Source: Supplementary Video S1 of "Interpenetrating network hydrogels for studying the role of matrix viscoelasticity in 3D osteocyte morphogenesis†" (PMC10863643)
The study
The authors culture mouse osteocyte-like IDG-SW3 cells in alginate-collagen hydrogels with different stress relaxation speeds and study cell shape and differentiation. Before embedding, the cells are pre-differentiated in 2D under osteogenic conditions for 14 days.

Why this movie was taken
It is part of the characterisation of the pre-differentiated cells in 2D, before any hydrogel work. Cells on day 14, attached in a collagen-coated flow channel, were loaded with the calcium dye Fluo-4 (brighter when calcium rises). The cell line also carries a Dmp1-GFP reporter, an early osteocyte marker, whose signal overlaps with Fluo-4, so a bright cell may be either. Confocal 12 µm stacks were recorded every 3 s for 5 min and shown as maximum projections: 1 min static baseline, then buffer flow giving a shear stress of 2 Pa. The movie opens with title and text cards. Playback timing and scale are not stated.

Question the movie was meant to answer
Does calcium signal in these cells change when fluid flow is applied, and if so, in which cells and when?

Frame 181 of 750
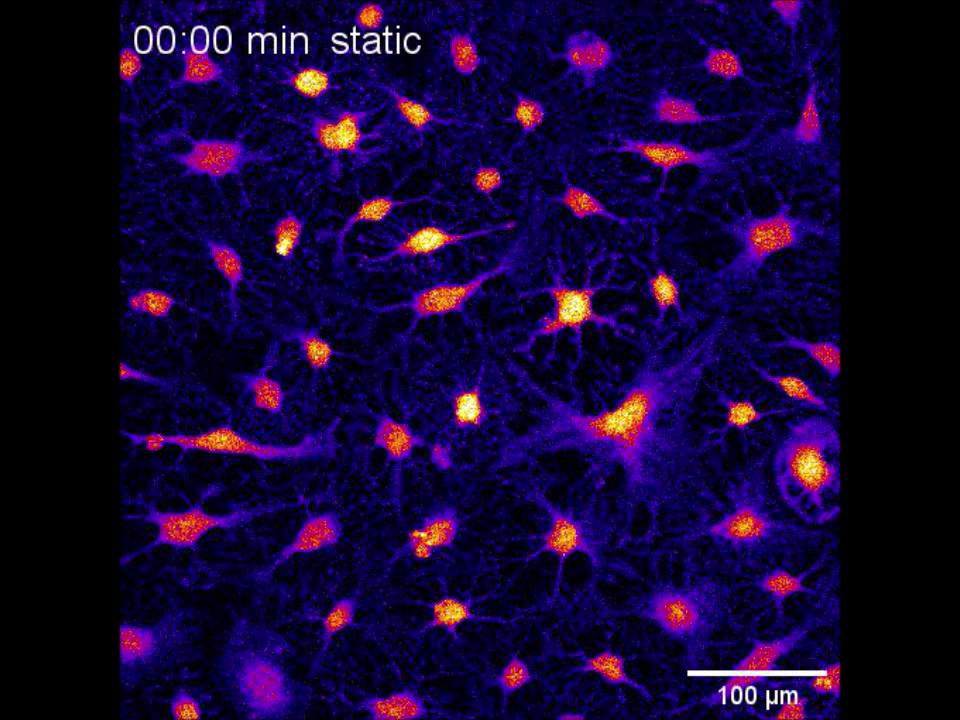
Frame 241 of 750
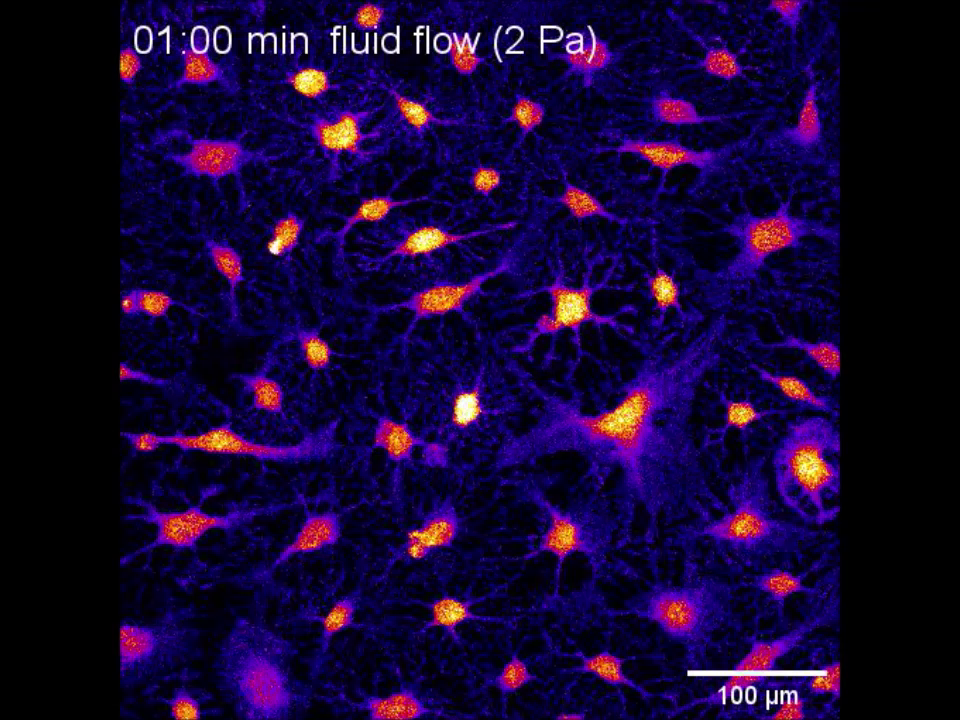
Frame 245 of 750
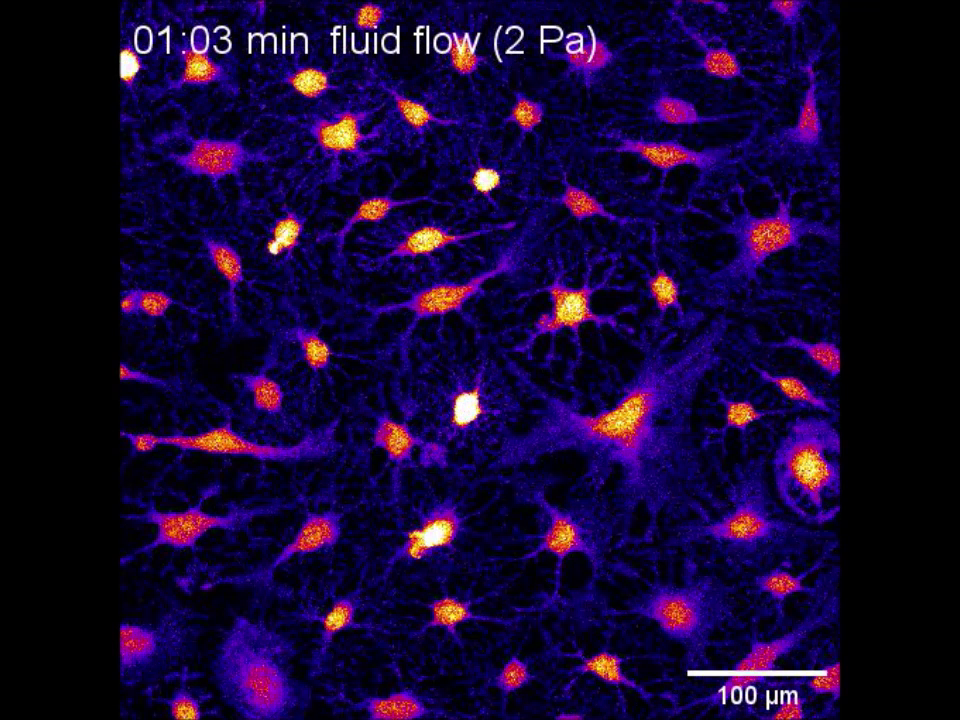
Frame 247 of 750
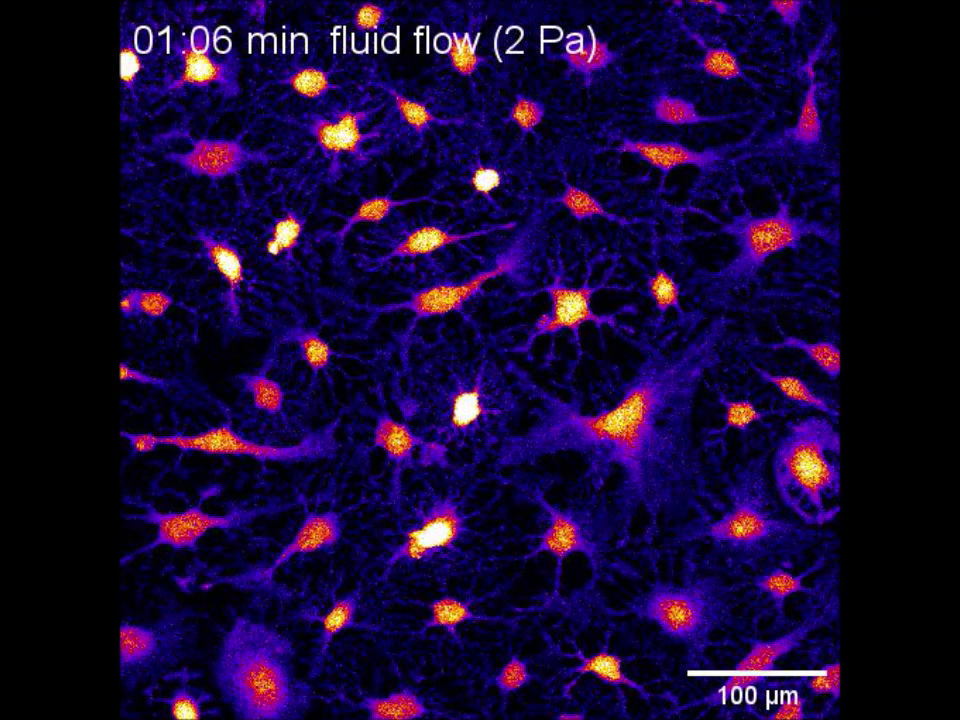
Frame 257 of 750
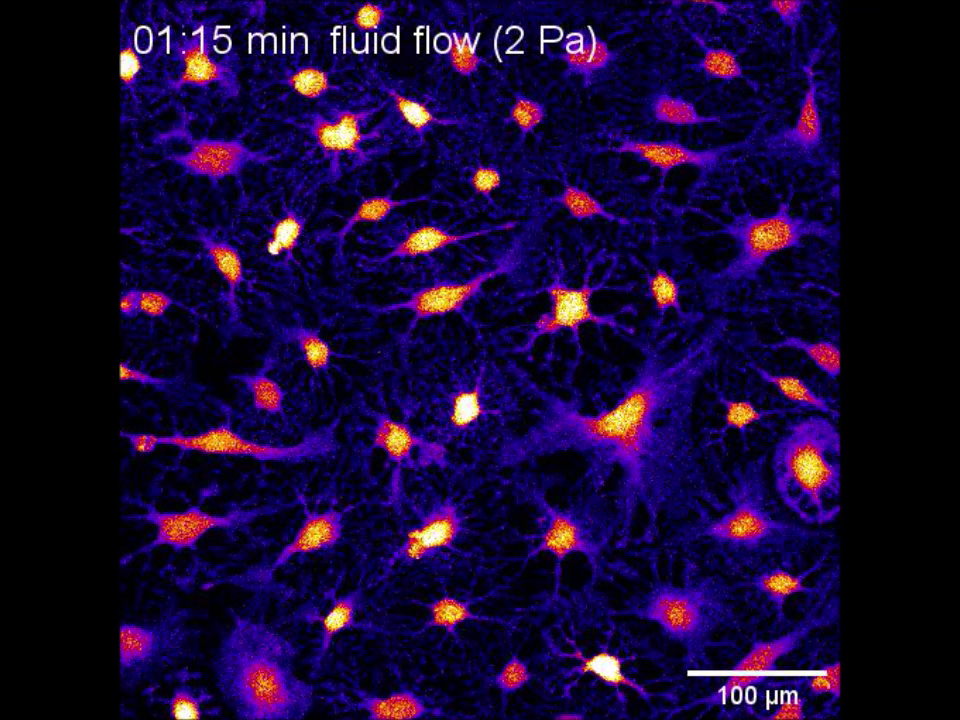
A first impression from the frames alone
A lobe stays saturated while its cell body rises, clears and refires. Seen: the lobe is the brightest part of this cell before flow, shifts by about 5 µm when flow starts, and stays bright at 02:06-04:57 when the body is low. Body and lobe calcium are therefore at least visually uncoupled, unlike the lobes of the lobed cell, which dim with their body. A sealed or leaky bleb, a calcium-loaded fragment merely stuck to the cell, or trapped dye or GFP could explain it. Persistent brightness despite drag and refiring makes free exchange through a wide neck unlikely.

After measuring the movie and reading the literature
A bright blob ignores its cell's calcium pulses
In one bone cell (1 of 1 such object), an attached blob about 10 µm wide stays bright and steady while the cell beside it flashes twice under fluid flow, so the blob probably does not share calcium freely with that cell, though what the blob is remains untested.

The tests that would identify the lobe (photobleaching, a membrane label, z-slices, a separate GFP channel) cannot be run on this movie. What follows concerns one lobe on one cell.

What is seen. A round lobe about 10 µm wide is the brightest part of the cell before flow. By the first flow image it has swung about 6 µm to the left, while the frame drifted less than one pixel. It stays attached to the end. The body fires in two pulses: from 126 to over 230, down to 125 at 93 s, up again near 110 s, then rests near 120. The lobe core stays at 228-243 over both pulses and does not fall with the body. 'Saturated' needs correcting: about half of its pixels were clipped before flow and about 85% after.

Why this is not enough alone. White on this display means 90 or more, so a coupled lobe with a high baseline could pulse unseen. I measured its unclipped outer edge. The widest sector gives +2.8±3.1, +1.1±4.2 and -1.5±4.4% per full body swing, and apparent area changes by -3 to +2%. In contrast, cell edges reported firing in 16 of 16 other firing cells, and an added 20% rise would have been seen.

What goes against it. Narrow sectors disagree: up to +14.7±7.2% on the left and down to -19.5±6.5% below. Opposite signs suggest slight movement, and the lobe centre does shift 0.37 px with firing, but this is my inference. Rises of 10% or less cannot be excluded. The lobe also brightened slowly after flow onset, unexplained.

What is inferred. Free sharing of calcium between lobe and body is unlikely (about 80%). The lobe may be a remnant of a dead or rounded cell stuck to the body, the most ordinary account, since cells were reseeded and the authors assume some apoptosis. A sealed bleb is possible. High lobe calcium is not established, because Fluo-4 and GFP share the channel.

The paper boxes this cell as a responder in Fig. 2F, and a trace in Fig. 2G matches its body by eye. ESI Figs S2 and S6 do not show the lobe, and I found no text on it. The nearest known work shows calcium differing between bleb and body in cancer cells. What is left as new is one steady example beside a firing osteocyte-like cell. The 3D movies cannot test repetition. It is a real but small case, and a caution for whole-cell ROIs.

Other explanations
1. Coupled lobe with baseline above the display ceiling, pulses hidden by clipping (~10%). For: 83-86% of pixels clipped during flow; one narrow sector at +14.7±7.2%. Against: widest-sector rim and area flat, injection test.
2. Excess GFP or dye in a freely connected lobe (~3%). Established knowledge: a wide neck should equalise soluble fluorophores within minutes, and body calcium would still add to the signal. GFP or dye in a SEALED compartment stays open.
3. Lobe Fluo-4 already calcium-saturated and so blind to rises (~5% as a separate account). It would still need a barrier, as the lobe stays high when the body is low.
4. Focus or pressure artefact (~2% for the contrast). May explain the slow brightening after flow onset, as a stellate cell also rose from 219 to 236-244; cannot explain the lobe-body difference.
5. New flow-induced bleb: excluded, as it is present and bright at 00:00.

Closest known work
Nearest: PMC7817837 (passages opened). DLD1 cancer cells: GCaMP6s calcium is higher in expanding blebs than in the body and decreases in retracting blebs. Same: bleb and body signals can differ. Differs: transient cycling blebs, no flow. Left as new: one steady bright lobe beside an osteocyte-like body that fires twice under shear.
PMC13083957 (passages opened): same theme, calcium and CaMKII enriched in expanding blebs.
PMC3443220 (passages opened): HEK293 bleb-derived microparticles released by pipetting shear are loaded with Fluo-4 and respond on their own; without shear the protrusions stay attached. Differs: isolated, receptor-driven.
PMC5859015 (passages opened): flow-induced calcium oscillations in osteocytes drive contraction and vesicle release; vesicles likely exosomes or microvesicles, not a 10 µm lobe present before flow.
PMC6974724 (listing only): membrane disruptions in osteocytes under shear; a lead, not tested.

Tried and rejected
Core mean and clipped fraction as coupling tests: insensitive, replaced by rim and area. Narrow rim sectors: signs conflict with side, so I rely on the widest sector and area, but report both. My first report said no other sector was significantly positive and left out that several were significantly negative; corrected. Drift as the cause of the shift: rejected (0.65 against ~8 px). Bleaching: core and rim nearly constant, uninformative. Lobed cell as contrast: lobe follows body (corr 0.74; rim +14.5±2.6% as 9.6±2.6 on 65.9), but blur may help. Lobe brightening at flow onset not interpreted.

